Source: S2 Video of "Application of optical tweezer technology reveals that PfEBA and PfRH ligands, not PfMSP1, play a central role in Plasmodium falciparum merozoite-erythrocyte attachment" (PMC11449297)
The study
The authors use focused laser beams (optical traps) to move newly egressed merozoites and erythrocytes, place them in contact and pull on them, and compare parasite strains, gene deletions, antibodies and inhibitors.

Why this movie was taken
It illustrates one version of the assay in wild-type strain NF54. A merozoite is positioned between two erythrocytes, left for about 2-5 s, then pulled on. Often one erythrocyte is stuck to the slide and one trap is enough; here neither is, so both erythrocytes are held by traps. The file is said to contain several examples, so the field may change. Brightfield, no fluorescent marker; purified schizonts mixed with uninfected erythrocytes, 37°C, 60x water objective, recorded at 20 frames/s. Playback speed is not stated. Assay measurements are made within 180 s of egress. No scale bar or clock is seen in the two frames checked; the original pixel size was 0.0973 µm, but the movie may be rescaled.

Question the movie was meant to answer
When both erythrocytes are held in traps and pulled, what happens to each cell's shape and to its contact with the merozoite?

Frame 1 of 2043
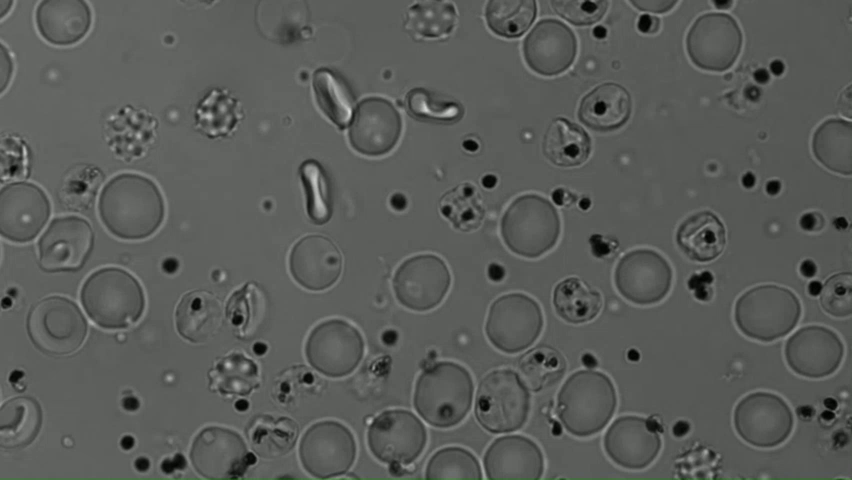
Each merozoite, a non-motile-looking but invasive cell about 1-2 µm long, has only minutes after egress to find and enter a new erythrocyte. From other work, surface proteins and then ligands released from its apical organelles bind erythrocyte receptors such as glycophorins and basigin. The erythrocyte's spectrin-supported membrane is soft under bending and shear, so it can wrap or stretch before recoiling. The experiment pits that elasticity against adhesion: with both erythrocytes trapped, each should deform until a merozoite contact gives way.

The culture is at and around egress. Several infected cells still hold dark haemozoin, including a lumpy one that is probably a schizont, while compact dark bodies lie free, most likely haemozoin-containing residual bodies left by earlier ruptures. Most uninfected erythrocytes rest as smooth discs; a few are crenated, for which this frame gives no cause.

Three erythrocytes stand edge-on, showing the biconcave profile or a bend. Trapped erythrocytes often turn this way, but which are held is not yet evident. A small particle, probably a merozoite, sits between a round erythrocyte and its bent edge-on neighbour. Neither cell is visibly drawn out toward it, so attachment remains untested.

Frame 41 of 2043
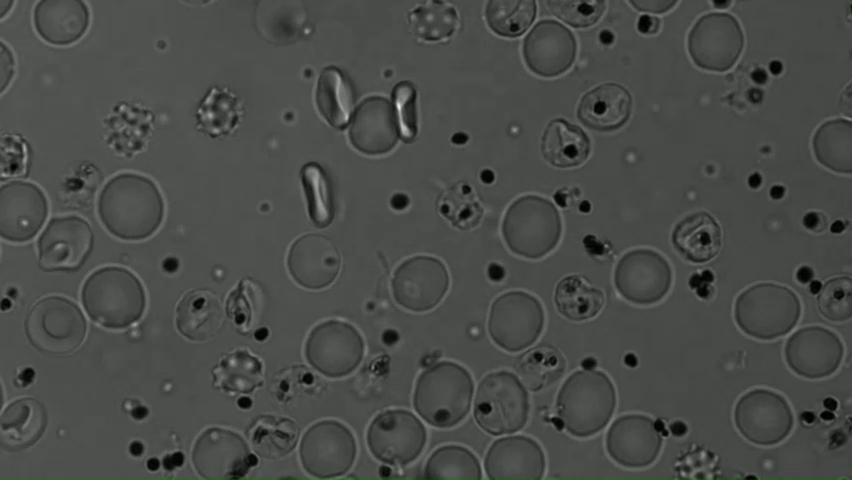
The edge-on erythrocyte beside the probable merozoite is being brought into broad contact with its round neighbour, which is the setup step of the assay rather than the pull. It swings around its near end, quickly at first and then settling, until its flank lies along the round cell. Surrounding cells barely move, so a trap is probably steering it, although adhesion through the merozoite could be helping to hold the pivot.

As it turns, its bent outline straightens into a more regular biconcave profile. The bend was therefore reversible, as expected of an elastic spectrin-supported membrane, and not a fixed abnormality.

The particle is visible between the two cells early in the swing, then can no longer be separated from their touching edges. It is probably sandwiched there, where its surface could meet both membranes. Neither cell is drawn to a point, so contact is shown but attachment is still untested.

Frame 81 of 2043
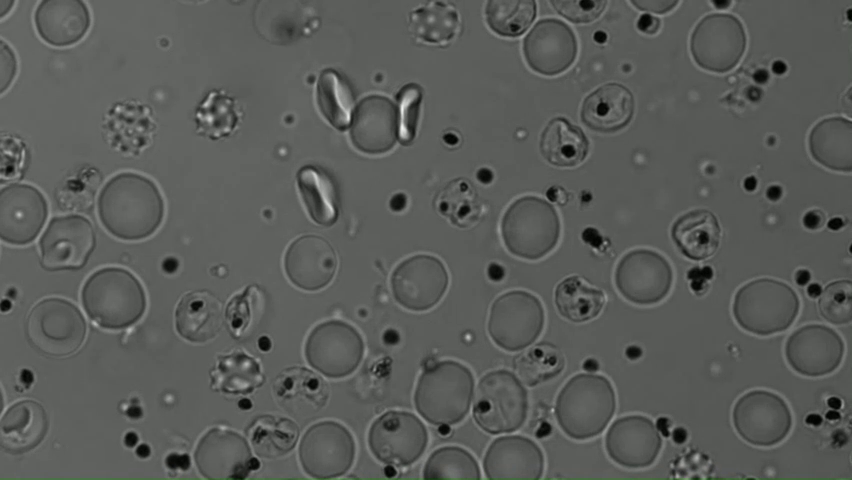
The trapped-cell contact has not yet been put under a pull that either membrane visibly resists. The edge-on erythrocyte at the round cell begins to open away again at the end that had served as its pivot. That end leans outward and the cell bows a little, while the end that swung in stays against the round cell. Slight trap movement or the cell's own bending could do this. The probable merozoite comes back into view as a small dark bump in the opening wedge, at about the place where it first lay. It may touch both membranes, but with neither cell drawn to a point the contact does not show adhesion.

The separate edge-on erythrocyte just below gradually rolls, showing more of its dimpled face. That is mostly reorientation of an intact biconcave disc, so its broader outline need not mean stretching.

Elsewhere, a faint particle leaves the rim of an uninfected erythrocyte and comes to lie beside a neighbouring infected cell. If it is a merozoite, which its blurred form cannot establish, it had not attached firmly to the first cell; random drift would suffice.

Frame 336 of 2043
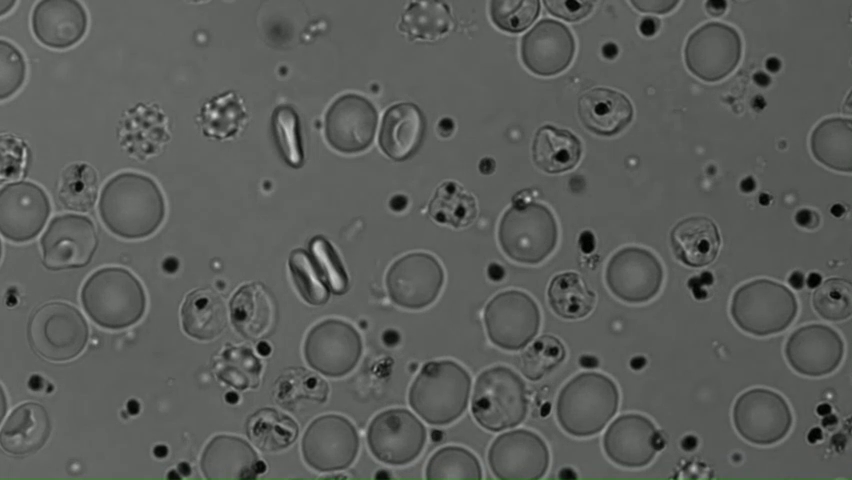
Two bridges are now at work: a new pair is assembled around a probable merozoite, while an existing contact in the upper group gives way. The separate edge-on erythrocyte turns into sharper profile, then moves down to a flat neighbour that carries a small dark body. The neighbour tips upright and both settle flank to flank, as expected if each is held in a trap. The body stays visible between them as a small bright spot nearer one end of the contact, its contrast probably reversing with focus. It is thus sandwiched where it could bind both membranes, but neither cell is drawn to a point, so this is still positioning.

In the upper group, the left erythrocyte rolls flat over the round cell, with a dark body at their overlap. It then turns edge-on quickly, its near tip still joined to the round cell through that body, and parts from it. The body stays on the round cell's rim. If it is a merozoite, its hold on the left cell failed first, with no visible tether. The right-hand partner loses its bend and shows its dimple, consistent with elastic recovery as trapping eased.

Elsewhere, small bright particles, possibly merozoites, gather at an uninfected erythrocyte's rim; one later overlies its face. A pigmented clump stays along its edge. The cell's outline barely changes, so these contacts do not establish invasion.

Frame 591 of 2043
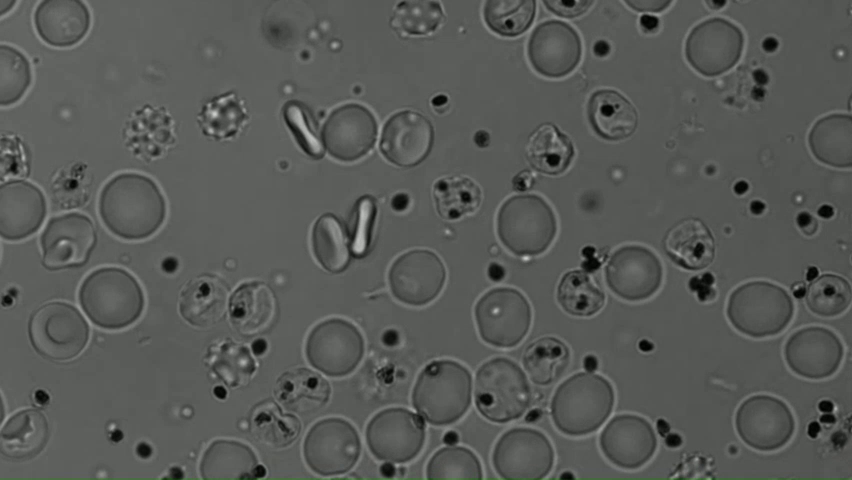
The lower erythrocyte pair keeps one small contact while the rest of their flanks separate, with the probable merozoite visible in it. They first turn upright still side by side, then open fairly quickly into a V as the pair is carried toward the upper group. The V persists, with the right cell's lower end close to its neighbour and a small bright body between the two membranes near the apex. That is where a merozoite stuck to both would sit, although trap positioning could also hold the geometry. The left cell looks broader, mainly because it rolls to show more face, probably as its trap's hold weakens; the right keeps its biconcave profile. Neither is drawn to a point, so any load is still too small to stretch the membrane visibly.

In the upper group, the freed left cell is carried back beside the round cell, with the dark body once more between them, and no pull on it follows here.

At the uninfected erythrocyte noted earlier, the pigmented clump comes away toward an infected neighbour, so it was only weakly attached. A bright particle, possibly a merozoite, shifts over the face to the lower rim. Such mobility fits loose surface contact or drift, and the host's smooth outline gives no evidence of invasion.

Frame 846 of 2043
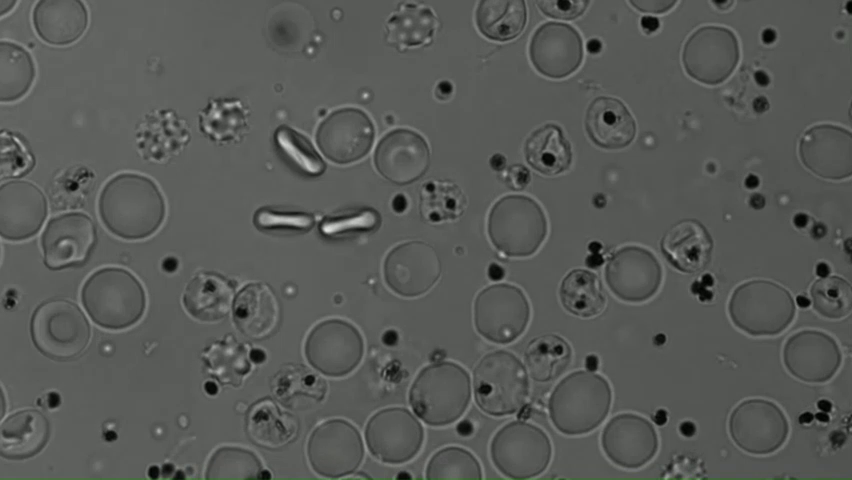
The lower erythrocytes are now linked end to end through one small contact, with the probable merozoite at the hinge. The left cell first flips from nearly face-on to edge-on, as if a second trap had taken hold of it, and the V widens. The V then briefly narrows as the right cell rolls to show its face and back. It opens widely, comes nearly straight, folds a little again and finally straightens. The same neighbouring ends stay together throughout, and the small bright body stays between them, becoming more exposed as the line straightens.

If the traps draw the far ends apart while a small adhesive site holds the near ends, each flexible disc should rotate into the line of force before stretching much. Trap steering could also align them, but a hinge that persists through closing and reopening makes chance contact less likely.

Both cells keep rounded ends and dimpled biconcave profiles, each about as long as an ordinary erythrocyte is wide. The load has therefore mostly reoriented them rather than visibly stretching their membranes, and the bond's strength remains untested.

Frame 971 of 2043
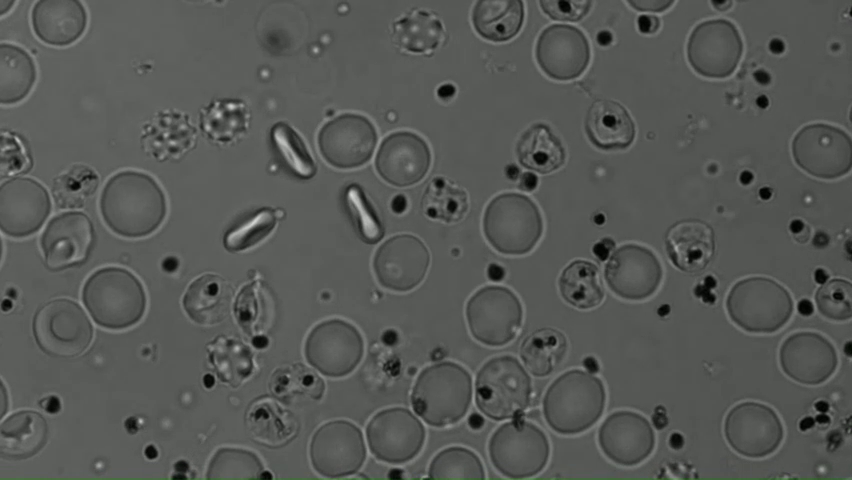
The merozoite's contact with the right erythrocyte gives way under the pull, while its attachment to the left one holds. The bridging particle, almost certainly the merozoite, becomes clearly exposed as the near ends draw slightly apart, still spanning the gap. The gap then opens abruptly, within four frames, and the merozoite goes with the left cell. It stays at that cell's tip as the cell tilts, so it is attached there and not merely trapped between the two.

Both cells lie on the same line of pull, so the weaker of two adhesive sites probably failed first. Different receptor-ligand numbers or merozoite orientation could explain the difference, but its apical end cannot be identified.

Both erythrocytes lengthen gradually while the bridge holds, then shorten at the moment of release, the right by about 7% and the left by about 5%. This is the recoil expected of elastic, spectrin-supported membranes that had been under tension. The stretch is modest and no lasting tether appears, so this bond failed before either cell was strongly deformed. The freed right cell keeps its biconcave profile and later swings steeply away, probably steered by its trap. Attachment persists on the left, without evidence of invasion.

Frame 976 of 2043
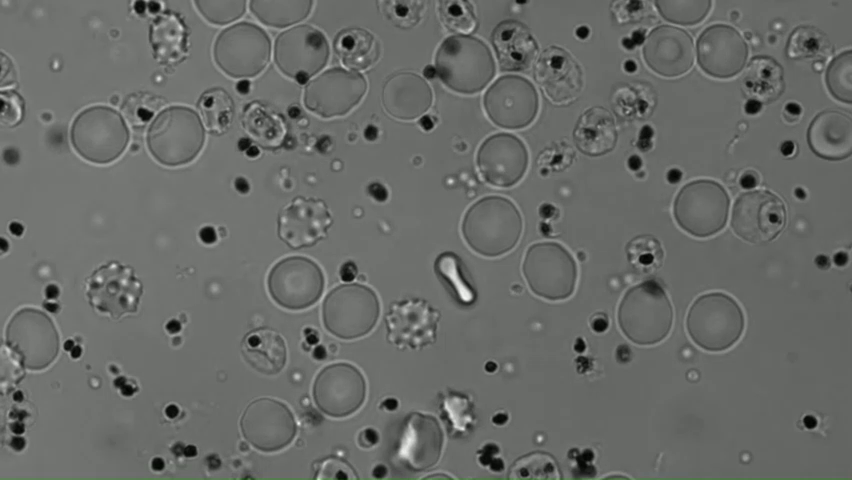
The first test ends with the merozoite still attached to the left erythrocyte, and the recording then cuts to a different group of cells. Its later fate, whether detachment or invasion, is therefore unknown, and none of the differences across the cut are cell responses.

In the new field, one erythrocyte stands edge-on among flat-lying neighbours, so it is probably already trapped. Its dumbbell profile is the normal biconcave disc seen from the side, about as long as nearby cells are wide, so it is not visibly stretched. No merozoite can be made out on it, and a second trapped partner is not yet evident. Several small pale particles cluster beside an uninfected erythrocyte above it, some at its rim; some may be recently released merozoites.

Crenated erythrocytes are present here too. In other work such echinocytosis usually follows merozoite entry, starting about half a minute after internalisation (PMC4344246), but storage, medium or glass can also cause it, and these cells' histories are unseen.

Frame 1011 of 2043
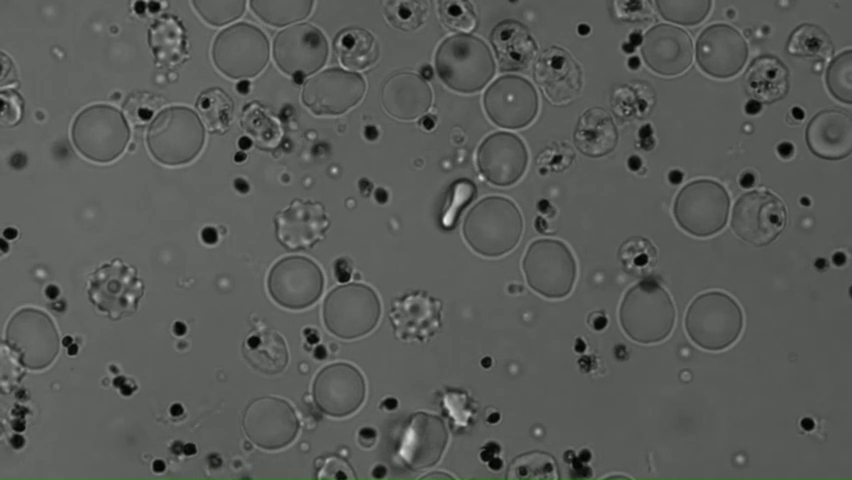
The edge-on erythrocyte is being carried toward the cluster of probable merozoites, the pick-up or positioning step of a new test. It moves quickly, then decelerates as it curves around the flank of a flat-lying erythrocyte, turning steadily until its leading end lies just below the particles. Neighbouring cells stay put, so flow is an unlikely cause. This supports the earlier reading that a trap holds it.

The cell keeps its biconcave profile and about the same length throughout, so viscous drag and trapping are not visibly stretching it. Its leading end looks a little broader, which could be slight tilt or mild deformation by the trap. It now lies very close to the flat-lying cell, but neither outline is distorted, so nothing indicates adhesion between them.

Most of the small particles jostle in place, as Brownian motion would produce. A bright one sits on the near rim of the flat-lying erythrocyte above, and the trapped cell's leading end has been brought almost onto it. That particle is therefore the likely test merozoite and its host the likely second partner, although contact with the trapped cell is not yet made.

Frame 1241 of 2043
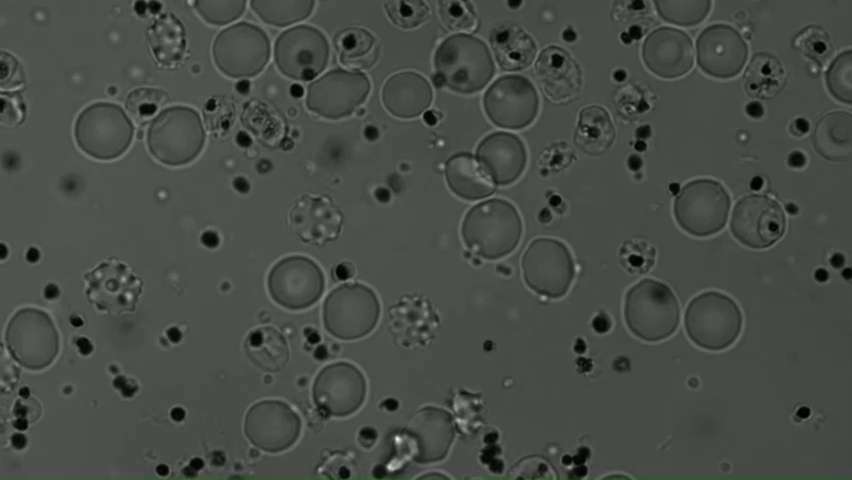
The trapped erythrocyte closes on the particle at its upper neighbour's rim, so a probable merozoite is now sandwiched between the two cells. The leading end first covers the particle, and a small bright spot then stays at that contact as the cell swings across the gap and bows along its lower neighbour. This is loading rather than pulling.

The trapped cell's profile next broadens fairly quickly into a dome, then more slowly into a rounded disc overlapping the upper neighbour. Loss or weakening of the trap's grip would let it lie flat, although contact with its neighbours could also tip it. The larger outline is mostly reorientation of a flexible disc, not stretching, and the transient bow fits easy bending of the spectrin-supported membrane. No membrane is drawn to a point, so attachment remains unproven.

The other probable merozoites drift apart as the cell arrives, and one or two remain close to its upper outer rim.

At the lower edge of the field, a bright edge-on cell, probably an erythrocyte, bends into a hook and then crumples. Trapping is not evident there; crenation or damage is possible, with the cause unknown.

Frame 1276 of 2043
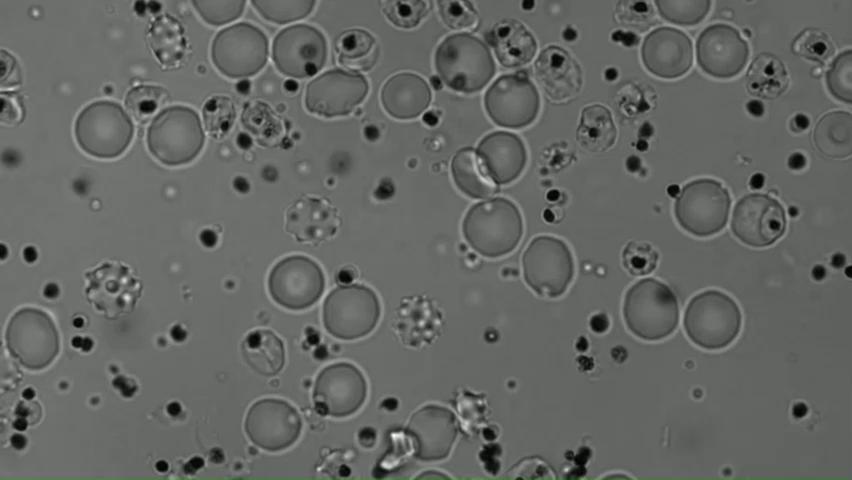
The second test is still in its positioning phase, with no membrane under visible load. The formerly edge-on erythrocyte stays lodged between its two flat-lying neighbours and overlapping the upper one. Late in the interval its exposed part narrows slightly and the bright fold-like band at the overlap becomes more curved, so the disc is probably tilting or bending a little in place. A trap re-engaging it could do this, but so could its own flexing against its neighbours. The whole field brightens at the same time, an illumination change that makes small contrast differences unreliable.

A small body can be made out within the overlap, probably the merozoite covered earlier, which has now had a long contact with both membranes. Neither neighbour is indented or drawn to a point, so adhesion is not yet shown. Other small particles, possibly merozoites, remain near erythrocyte rims or jostle freely, as Brownian motion would produce. The distorted cell at the lower edge stays crumpled with only small shape changes and shows no recovery to a disc; this fits damage or a trapped fold, with the cause unresolved.

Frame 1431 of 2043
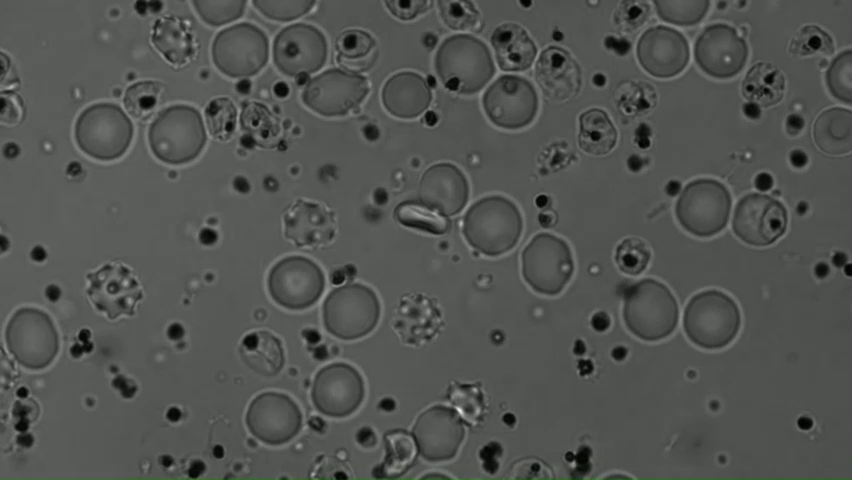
The trapped erythrocyte now tows its upper neighbour, the first sign in this test that the two cells are mechanically linked. It quickly turns edge-on again and moves away from the lower neighbour; the upper one, still touching it, follows a little later, and then both nearly stop. The lower neighbour barely moves, so flow is unlikely. As the pair comes to rest, a small bright particle is visible on the contact between the two cells, probably the merozoite covered earlier. A merozoite stuck to both membranes would transmit the pull, although simple cell-to-cell sticking or a second trap could look the same.

The towed cell becomes slightly egg-shaped, with no drawn-out point or tether, so tilt could explain it. The edge-on cell is bent and wavy while moving, then straightens before tilting, as expected of elastic bending relaxing under lower drag.

The crumpled cell at the lower edge partly opens into a smoother cup. That weakens the earlier suggestion of fixed damage and favours a fold that can relax.

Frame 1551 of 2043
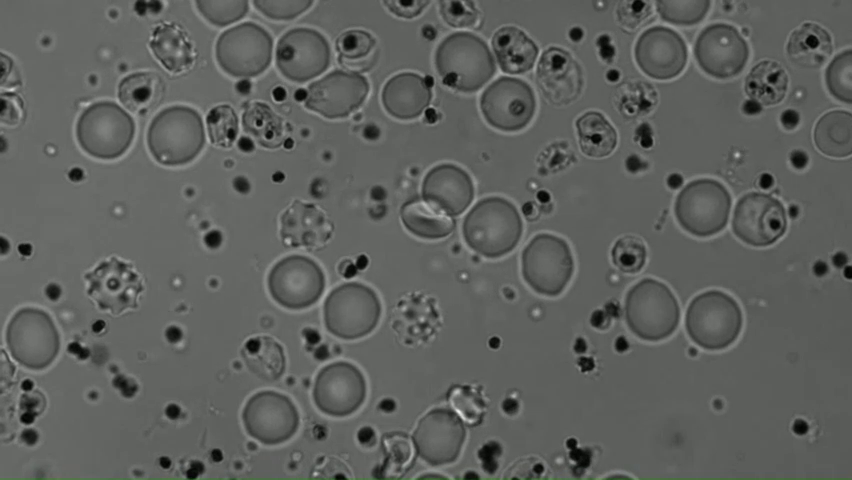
The linked erythrocytes rest in contact rather than entering a pull. The lower cell stays edge-on at first, then rolls fairly quickly through the middle of the interval and more slowly afterward, showing more of its face and overlapping the upper cell. Its length barely changes, so this is mainly rotation of a biconcave disc, probably from an altered or weakened trap hold. The upper cell regains a rounder outline, favouring tilt or slight elastic deformation over lasting distortion. Their contact persists, but without separating force this says little about adhesion. Bright spots remain at the site where the probable merozoite was seen, and one of them is likely to be it, although overlapping curved membranes now make it hard to single out.

Elsewhere, a dark ring-like body travels across the face of an erythrocyte above the pair, from near its upper rim toward the centre, while the cell stays in place. That mobility suggests haemozoin debris drifting over or under it rather than an intracellular parasite, though cell rotation could contribute.

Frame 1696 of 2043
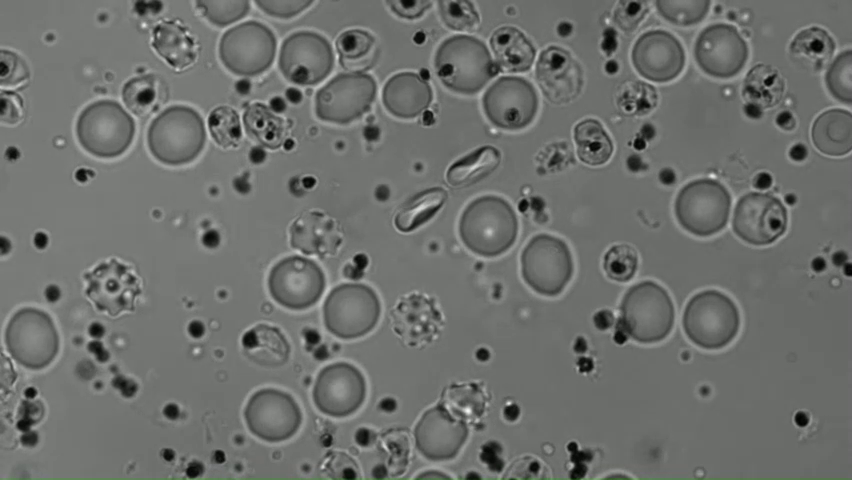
The second test now becomes a real pull, with a probable merozoite bridging two erythrocytes by their near ends. The lower cell turns edge-on first, leaving the bright particle distinct on its contact with the upper cell. The upper stays face-on longer, then flips edge-on as well, suggesting that a second trap has captured it. The pair opens quickly into a V and swings into line, with the particle held at the junction throughout. This makes the merozoite, rather than direct cell-to-cell sticking, the likely link behind the earlier tow.

Once aligned, the cells move little. Both look modestly longer than in the V, the lower one most clearly, with its near end slightly tapered. Its membrane is therefore probably starting to stretch; unbending, tilt or the trap itself could contribute. Both keep their biconcave profiles, with no long tether. The particle remains at the narrow gap, close to both tips, so neither attachment has clearly failed.

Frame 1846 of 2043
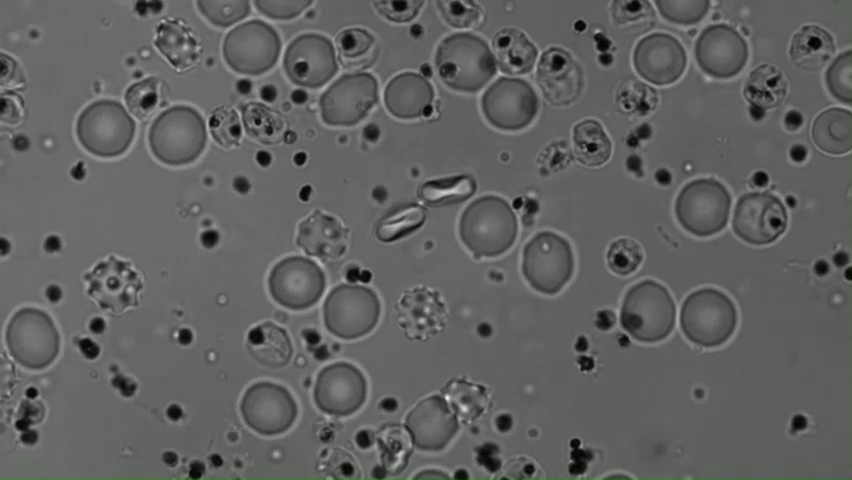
The merozoite bridge holds while both erythrocytes are kept under tension, then the load eases and the cells recoil. Through most of the interval the pair stays in line, both cells slim and slightly elongated, with near ends tapering toward the small particle, almost certainly the merozoite, in a narrow gap. The taper of both tips supports the earlier reading of incipient stretching.

Then, fairly quickly, the far ends come closer together and the line folds into a bend. The lower cell shortens by a little over a tenth and regains a blunter biconcave profile; the upper cell shortens less clearly. This is expected if spectrin-supported membranes recover elastically when the traps move closer or lose some hold. Tilt could account for part of the change.

Bond failure is unlikely to explain this relaxation, because the neighbouring ends remain joined and the particle is still visible between them. In contrast to the first test, where one contact failed, both attachments have so far survived visible tension. Receptor numbers or merozoite orientation may differ, but the forces cannot be compared here.

